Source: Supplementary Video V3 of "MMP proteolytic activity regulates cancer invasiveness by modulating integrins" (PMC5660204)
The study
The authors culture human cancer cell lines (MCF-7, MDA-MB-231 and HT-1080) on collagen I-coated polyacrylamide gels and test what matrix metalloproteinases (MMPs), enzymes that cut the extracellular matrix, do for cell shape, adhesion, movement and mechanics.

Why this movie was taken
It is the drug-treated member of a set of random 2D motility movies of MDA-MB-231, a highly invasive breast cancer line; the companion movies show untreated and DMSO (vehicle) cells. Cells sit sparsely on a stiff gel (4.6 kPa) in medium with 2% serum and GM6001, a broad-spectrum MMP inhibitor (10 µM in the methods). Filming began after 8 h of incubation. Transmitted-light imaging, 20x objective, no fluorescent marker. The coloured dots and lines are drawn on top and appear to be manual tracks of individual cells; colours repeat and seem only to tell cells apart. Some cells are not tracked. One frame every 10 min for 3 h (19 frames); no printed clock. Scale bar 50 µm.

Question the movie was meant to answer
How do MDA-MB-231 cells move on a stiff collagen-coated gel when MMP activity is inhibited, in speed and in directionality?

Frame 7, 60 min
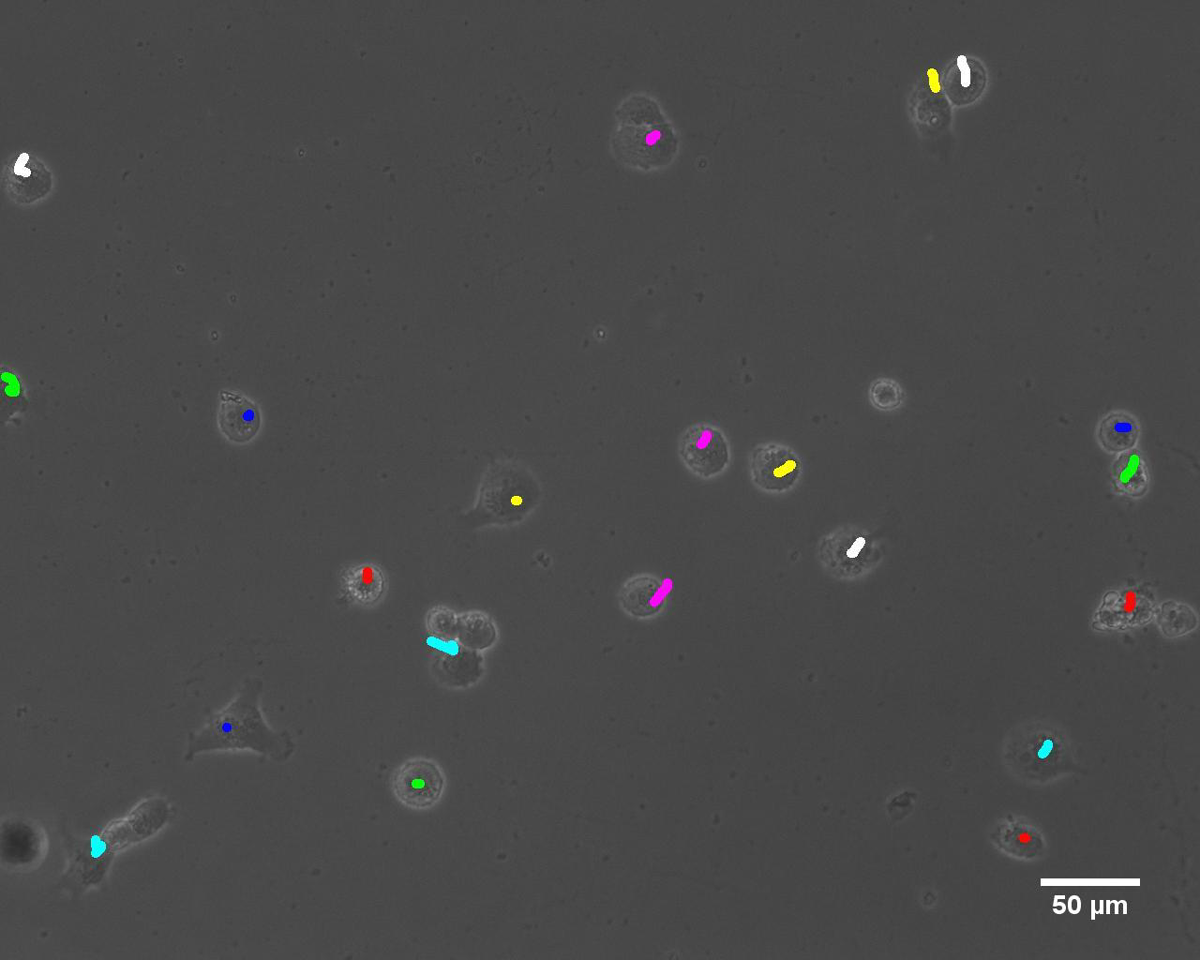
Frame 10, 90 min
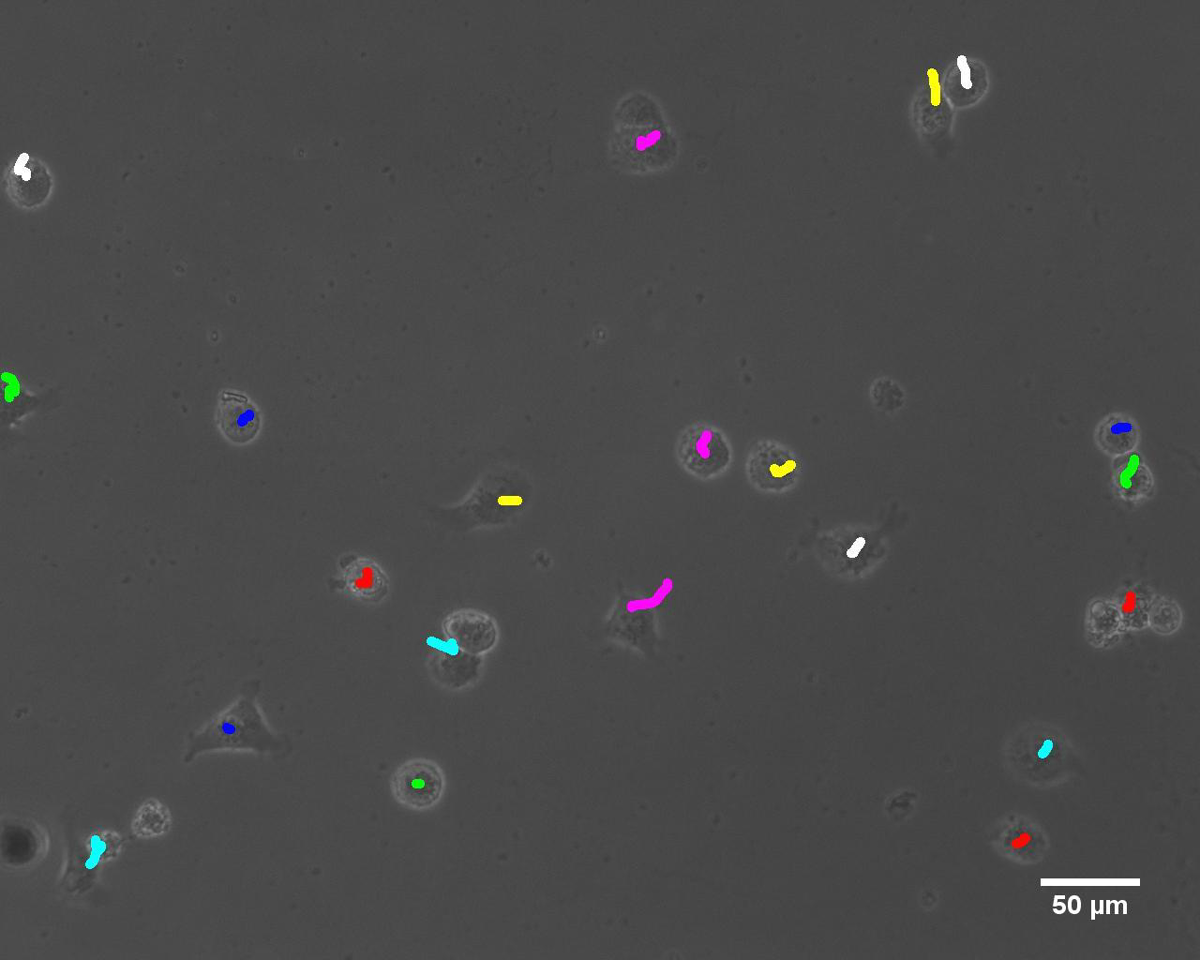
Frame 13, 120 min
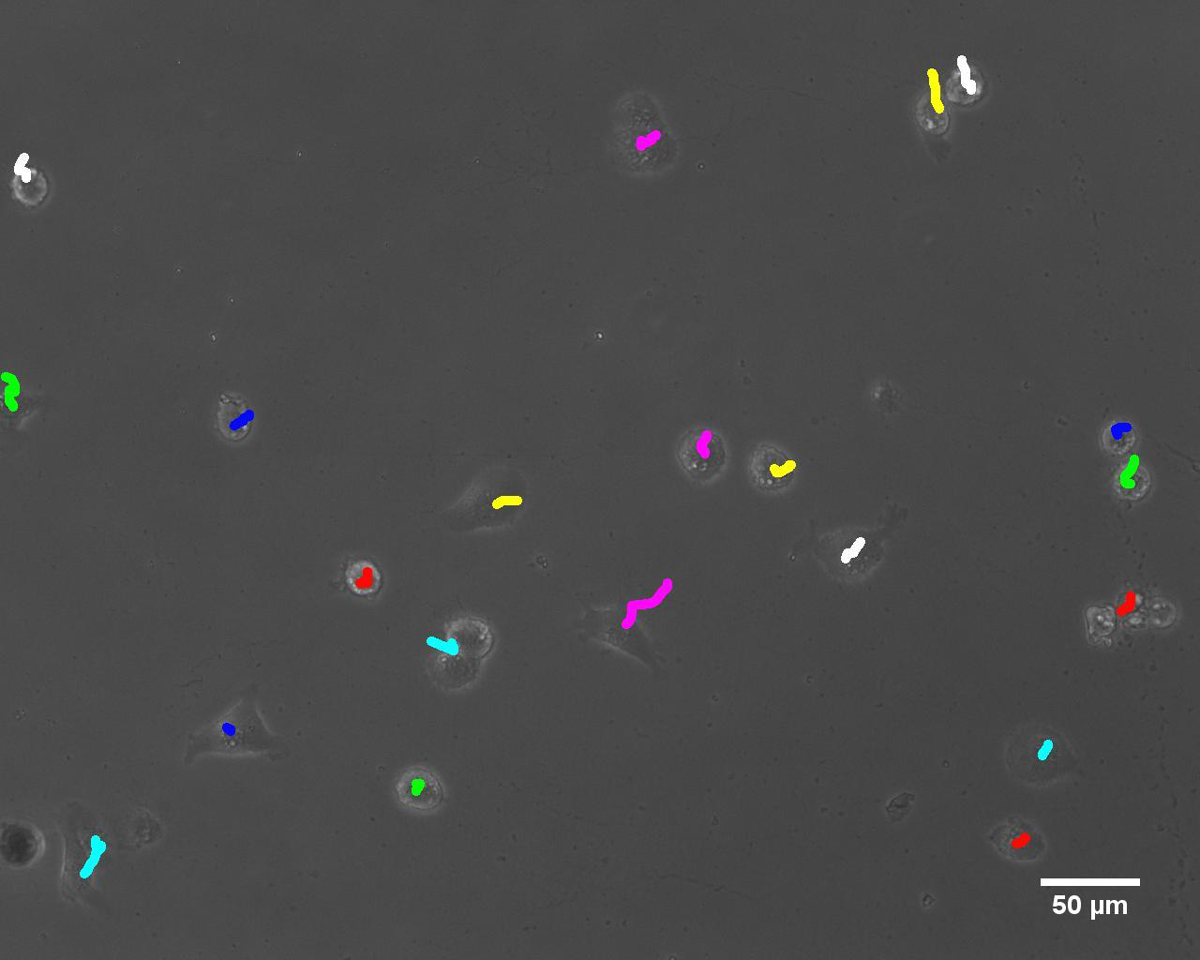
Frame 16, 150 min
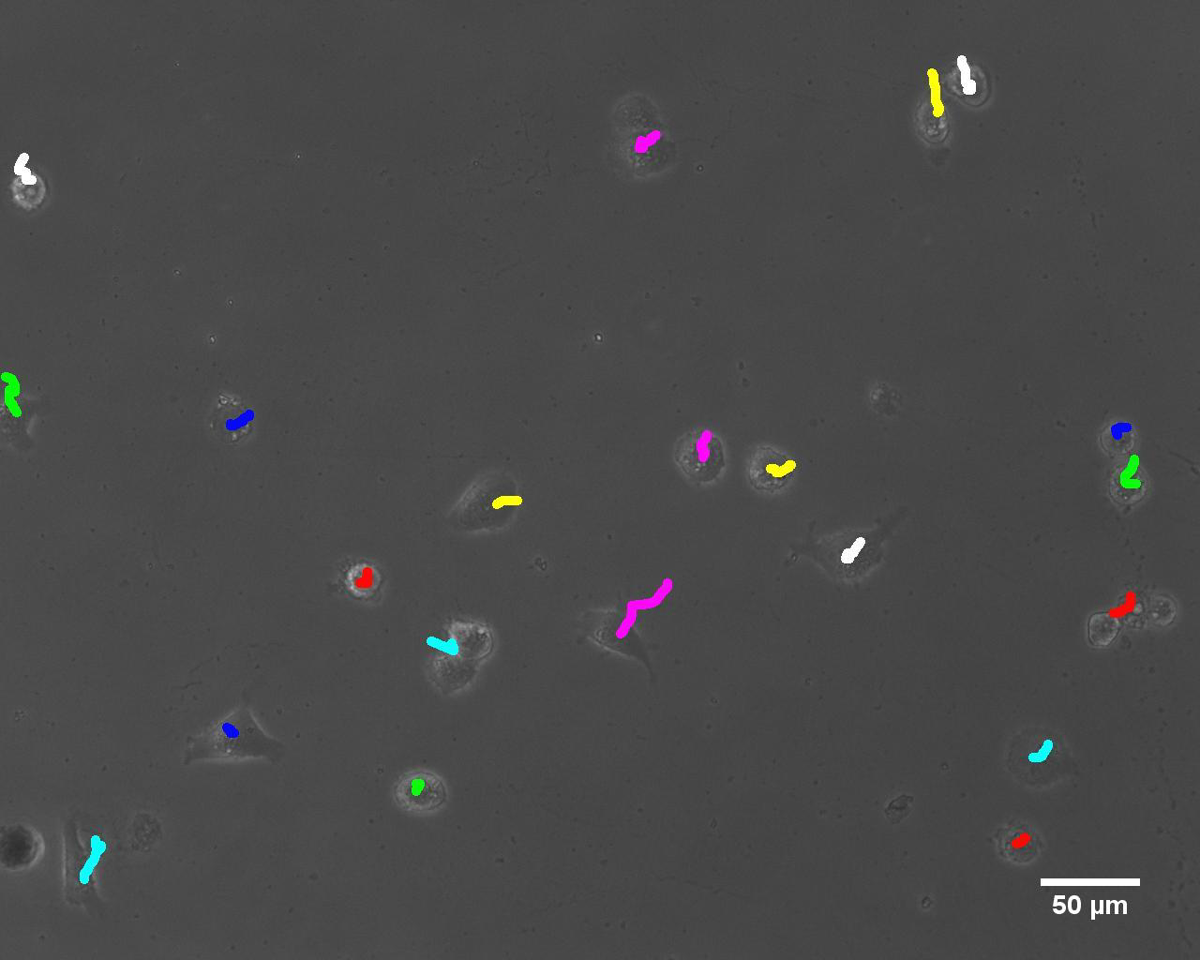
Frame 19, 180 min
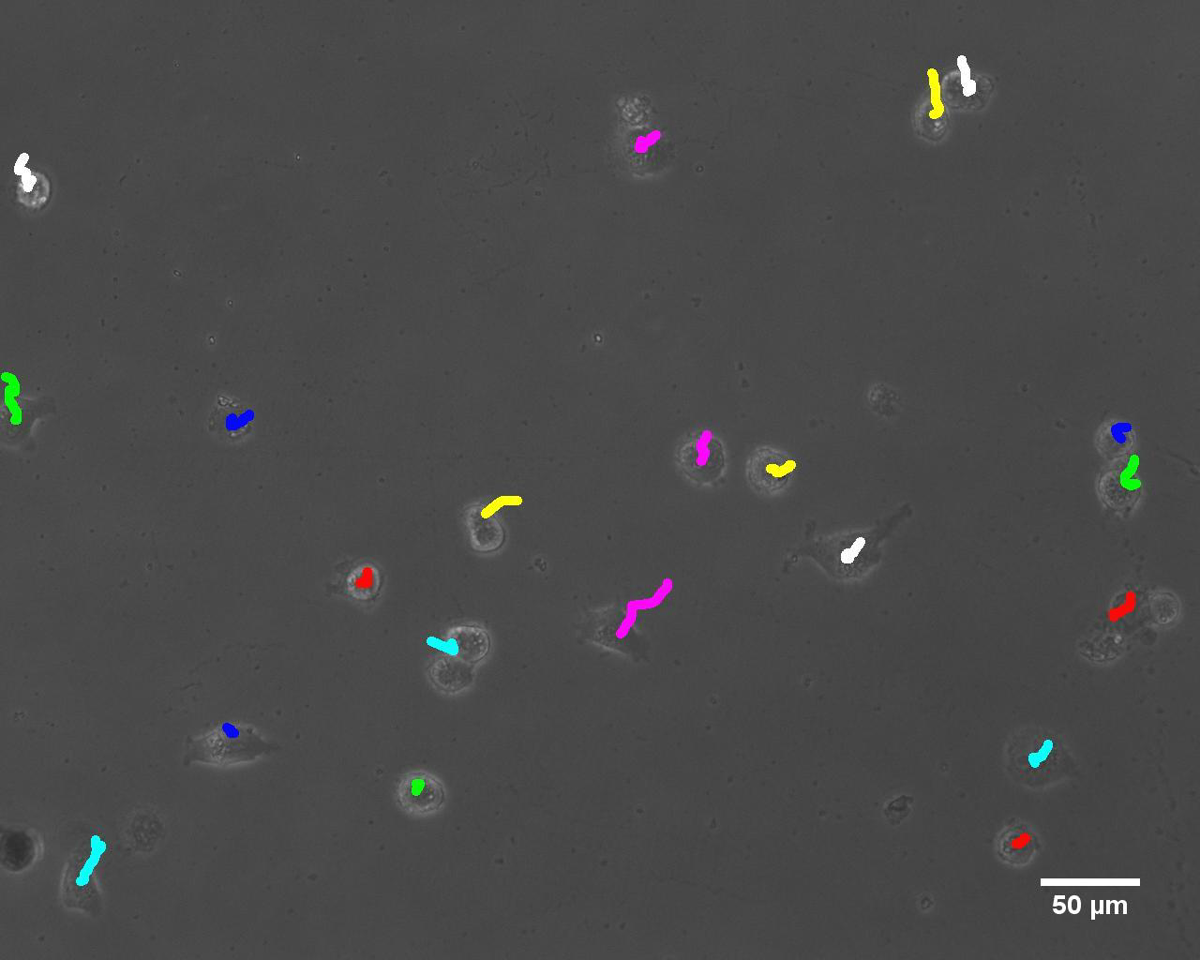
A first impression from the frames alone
Blebbing cells become smooth or swollen shortly before they fade to remnants. Seen: the lower-left body is rough at 80 min, smooth at 100, ballooned at 110 and a faint disc at 120. The isolated left cell becomes a pale ring at 140 and a remnant at 150. The right-edge body goes from lumpy to a smooth outline at about 140 and is a rough remnant by 170. Three separate bodies may share the order rough, smooth or swollen, then faint. Inference: smoothing marks loss of cortical contraction or volume control before rupture, so a smooth outline after blebbing would predict death and not recovery. Known: apoptotic cells can end in ballooning and lysis. The right-hand cell of the upper-right pair retracts a large bleb by 150, so one balloon alone is not decisive. The untracked cell that fades at 70-80 min shows no clear ballooning at this sampling.

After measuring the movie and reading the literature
Dying cells turn smooth, then lose contrast
In one movie, three bubbling cancer cells turned smooth before fading to remnants, but two others turned smooth and had not become remnants when filming ended, so a smooth outline does not reliably foretell death; the fading looks like the ordinary last stage of cell death in a dish.

Nothing in this movie measures membrane rupture, caspases or cortical contraction, and the one test available for "smoothing predicts death" went against it. Of five cells that changed from rough to smooth in the GM6001 movie, three became remnants and two had not done so when filming stopped.

Two of the reader's three bodies are confirmed. The lower-left body is rough at 90 min, smooth at 100, surrounded by translucent balloons at 110 and a faint disc from 120; brightness above background in a fixed disc falls 18.9, 12.3, 0.2. The right-edge body fragments, is smooth-edged at 140-160 min and a granular remnant at 170; 17.7 falls to 3.3. The remnant keeps much of its texture.

The isolated left cell does not fit. It was smooth from 30 min, gained granules, paled and became a remnant, and its contaminated brightness trace shows no abrupt fall. Conversely, the untracked cell, which the reader set aside, is granular, then a smooth double ring, then a remnant at 80 min; brightness falls 17.7 to 0.4. It shrank first. So smoothing preceded fading in three of four fading bodies, but clear ballooning in only one.

The counterexamples have limits. The neighbour of the right-edge body stays smooth for about 110 min. The green-tracked cell becomes smooth and keeps an outline, but dims by half in the last 20 min and may be starting to fade. A withdrawn balloon on the upper-right cell shows that one balloon is not decisive. A focus shift at 120 min weakens texture judgements there but cannot explain losses at four different frames.

A probable match occurs without the drug: one DMSO cell blebs brightly, turns smooth at 130 min and becomes a pale disc. Respreading remains a rival for it. Another DMSO cell blebs to the end without smoothing. With one field per condition and no reliable death count, a drug effect is untested.

The best explanation is ordinary lysis at the end of cell death in culture, probably secondary necrosis, at about 75% for the three measured bodies. PMC5216131 already shows blebbing followed by ballooning and lysis, and blebbing without ballooning. Figure 2, the supplement's text and the passages read in the source paper do not mention death. One practical caution remains, as inference: at least the tracks of the blue cell and the red right-edge cell appear to include dying cells.

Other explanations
1. Live cells flattening or respreading, so the halo falls. For: a dividing HT-1080 cell goes from bright and bubbling to dim daughters. Against: the GM6001 remnants look static, granular and no larger for the rest of the film (by eye; remnant masks were unreliable); the right-edge remnant was followed only 2 frames. About 7% for the 3 GM6001 bodies, about 30% for the single DMSO cell. 
2. Focus shift or detachment. For: focus changes at frame 13. Against: losses at different frames, neighbours remain bright, remnants stay. About 5%.
3. Primary necrosis or another lytic route instead of secondary necrosis. For: the blue cell does not bleb in the window. Not separable without markers; about 25% within the lysis reading.
4. A GM6001-specific end stage, such as death after loss of integrin adhesion. For: the paper reports reduced integrin beta-1, adhesions and pFAK under GM6001. Against: a probable case in DMSO (1 cell). One field per condition and no death count, so whether GM6001 raises death is untested. About 10%.

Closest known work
PMC5216131 (opened, passages) is the nearest: uncleared apoptotic cells swell and lyse in vitro; time-lapse shows macrophages beginning with blebbing and ending in secondary necrosis with ballooning, while DFNA5-deficient cells bleb and fragment without it. Same: blebbing, then ballooning, then lysis. Differs: macrophages and 293T, defined triggers, genetic and LDH tests. What is left as new: only a smooth stage without swelling in two bodies of one movie, and that stage is not specific to death.
Not opened, title and abstract opening only: PMC6994697 and PMC9047449 (label-free phase imaging of apoptotic and lytic death); PMC12401683 (apoptotic disassembly versus secondary necrosis, NINJ1). Whether they describe a smooth stage is unchecked. The GM6001/MDA-MB-231 death search returned no direct match.

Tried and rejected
Automated outlines worked only for isolated bodies and broke up after lysis, so remnant sizes are by eye. Automated loss search: not reliable enough for a census or a comparison of conditions. Brightness discs in a check were partly re-centred by hand; fixed discs in a check give the same fall for the lower-left, right-edge and untracked bodies. Blue-cell brightness is contaminated and showed no clear drop. Several movies change background level, so raw brightness was not compared between movies. First crops of two cells were off-centre and redone. The red-tracked cell left of centre keeps a bright changing surface and does not fade. The upper cell of the top pair becomes granular at frame 19, when filming ends.

